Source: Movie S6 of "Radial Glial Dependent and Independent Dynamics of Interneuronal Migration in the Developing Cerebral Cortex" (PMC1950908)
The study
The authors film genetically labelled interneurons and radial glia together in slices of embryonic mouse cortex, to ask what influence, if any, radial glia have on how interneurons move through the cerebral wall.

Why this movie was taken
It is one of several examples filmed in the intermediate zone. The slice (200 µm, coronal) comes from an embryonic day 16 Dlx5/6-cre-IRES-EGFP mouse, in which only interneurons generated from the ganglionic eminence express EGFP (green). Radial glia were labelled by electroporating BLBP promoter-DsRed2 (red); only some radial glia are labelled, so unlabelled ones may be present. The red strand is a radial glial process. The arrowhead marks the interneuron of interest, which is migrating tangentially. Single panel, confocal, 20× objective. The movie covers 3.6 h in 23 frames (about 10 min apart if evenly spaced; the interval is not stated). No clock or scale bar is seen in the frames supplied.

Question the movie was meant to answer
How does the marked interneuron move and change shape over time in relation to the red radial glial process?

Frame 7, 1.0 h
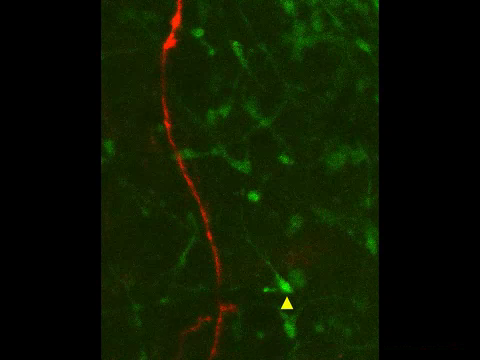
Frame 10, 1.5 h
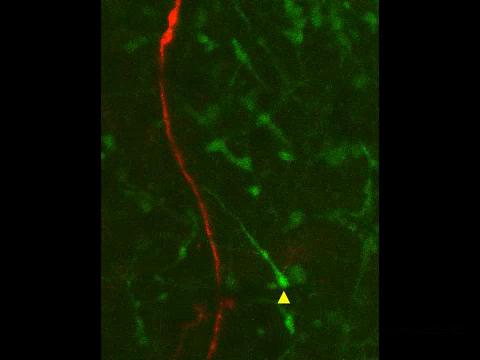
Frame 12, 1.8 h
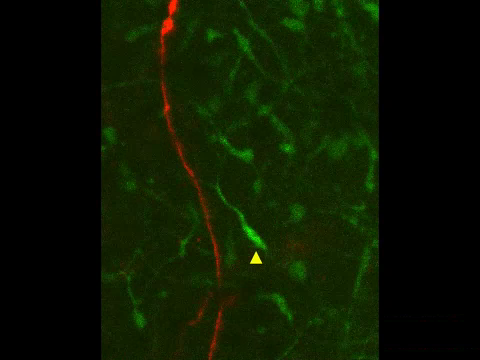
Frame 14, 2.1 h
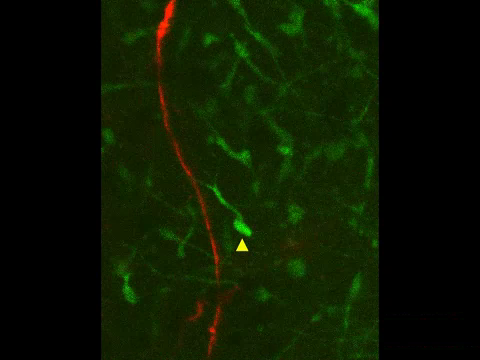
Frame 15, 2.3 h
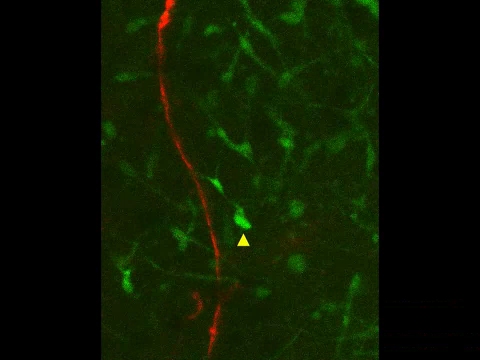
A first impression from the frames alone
A neighbour appears to cross the glia along the path the marked cell abandoned. Seen: while the marked cell switches branches (0.7-1.5 h), a faint straight thread stays along its old path and overlaps the glia. After allowing for slice drift with the two static round cells as landmarks, the neurite spanning the glia from about 2.0-2.1 h lies on nearly the same line. A soma overlaps the glia on it at 2.8 h and is on the far side by 3.1 h. A likely source is the interneuron just below the marked cell, which bends toward the glia at about 1.8 h and dims at 2.1-2.5 h. Inference: the route was permissive and may be a persistent track (axon or earlier neurite), so the marked cell's turn was probably a cell-specific choice rather than a local block.

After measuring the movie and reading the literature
A second neuron crosses where the first turned
In this slice of embryonic mouse cortex, one unmarked migrating neuron, probably the one just below the marked cell, sends a process across a radial glial fibre and moves its body over it in projection about an hour after the marked cell gave up a branch pointing toward the same part of the fibre, but depth is unknown and there is no good evidence that both used one lasting track.

The test that matters most, whether the second cell and the glial fibre lie at the same depth, cannot be run: no z-stack is supplied. Everything below is in projection, for one crossing in one movie.

Does a second interneuron cross the fibre near where the marked cell gave up its branch? Yes. After drift is removed, a thin green process spans the glia from about 2.0 h. It beats the 95th percentile of dim tissue in four of four frames on each side, though not always the strongest chance line. A cell body then follows it, overlaps the glia at 2.8-2.9 h, is past it at 3.1 h and keeps going.

Where did it come from? Most likely the interneuron just below the marked cell, which bends toward the glia at 1.5-1.8 h and fades at 2.1-2.5 h on approach; the crossing body brightens nearby at 2.8 h. The fading occurs in a patch that mostly stays put while the tissue drifts, so shadow or focus may explain it. That is inference; the link is broken for one to two frames and the speed jumps across the break.

The lasting-track idea came out badly. The thread seen while the marked cell switches branches is probably real in part (four of five frames on the left, three of five on the right). But the two lines differ by 7 pixels on the approach side if registered on cells, and by 12 if registered on the glia. On the far side they differ by 2.5 or 7. The early line points at the marked cell's old branch; the later one slopes toward the neighbour. Two successive leading processes explain this more simply than one shared axon.

Nor does the fibre look freely open. Of three unmarked cell bodies overlapping this stretch in the last 70 minutes, one clearly crosses, one arrives from the other side, stays and moves back, and one has an unclear origin. A complete block of every cell is unlikely if depths match. Why the marked cell turned is untested.

The paper already reports the event type. Over half of intermediate-zone interneurons pass such strands, with smaller groups turning back, pausing or changing direction (Figure 3B), and only a subset responds to a given glial cell. Movie S3 shows the same sequence more clearly, and a marked cell in S7 also passes strands. Branch choice and migration on axons are established. What is left is one undescribed pair of cells, too little to carry a claim about cell-specific choice.

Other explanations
1. A different interneuron arrives from another depth at the neurite's right end (about 25%). For: the neurite ends abruptly at x about 238, the soma brightens suddenly in f18, and the neighbour was moving slowly just before. Against: the neighbour disappears at that place and time.

2. A persistent axon or earlier neurite used by both cells (about 7%). For: left segments only 2.5 px apart with cell registration. Against: 7.3-11.7 px apart on the right and 6.9 px on the left with glia registration; left contrast dips to 3.5 in f10-11.

3. The early thread's right part is the marked cell's own thin distal branch being withdrawn (about 60%). For: contrast 8-10 collinear with the branch in f4, gone by f9. Against: it cannot be joined through to the left part.

4. The early thread left of the glia is noise or compression (about 15%). Against: above the 95th percentile in 4 of 5 frames. Adjacent frames may share compression, so they are not fully independent.

5. The crossing is at another depth with no contact: cannot be excluded, and would empty the word 'permissive'.

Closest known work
PMC1950908 (source, opened) is nearest: passing a perpendicular strand is its commonest class, and it says only a subset of interneurons respond to a given radial glial cell. New here: only that one unmarked cell in S6 does this near where the marked cell turned (n = 1).

PMC4396449 (review, opened at passages): one leading branch retracted while another is stabilised and sets direction; migration on corticofugal fibres; TAG-1 needed in vitro but not in vivo. Differs: no pair of cells at one strand.

PMC7642122 (opened at passages): interneurons repeatedly extend and retract branches to choose direction. Differs: explant coculture assay, no labelled strand in the passages read.

PMC11412908 (opened at passages): paired growth cones, one collapses and its branch is eliminated. Differs: PAK3 manipulation.

PMC5167520 (abstract only): thalamocortical axons affect the tangential-to-radial switch. Differs: population level.

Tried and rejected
A check returned no output and is not used. The control window in a check contained the marked cell and possibly real processes, so it was replaced by a block null and then same-frame nulls. The same-frame nulls are less favourable to the later neurite than a check: 5 of 8 side-frames beat the null maximum, though 8 of 8 beat the 95th percentile. Path kymographs were too noisy to show whether the neurite grew right to left or stood still. In f1-5 the green minimum was elsewhere (261,319), against the fixed shadow. Six literature searches gave no paper on a neighbour reusing an abandoned branch path, but they cover open titles and abstracts only.

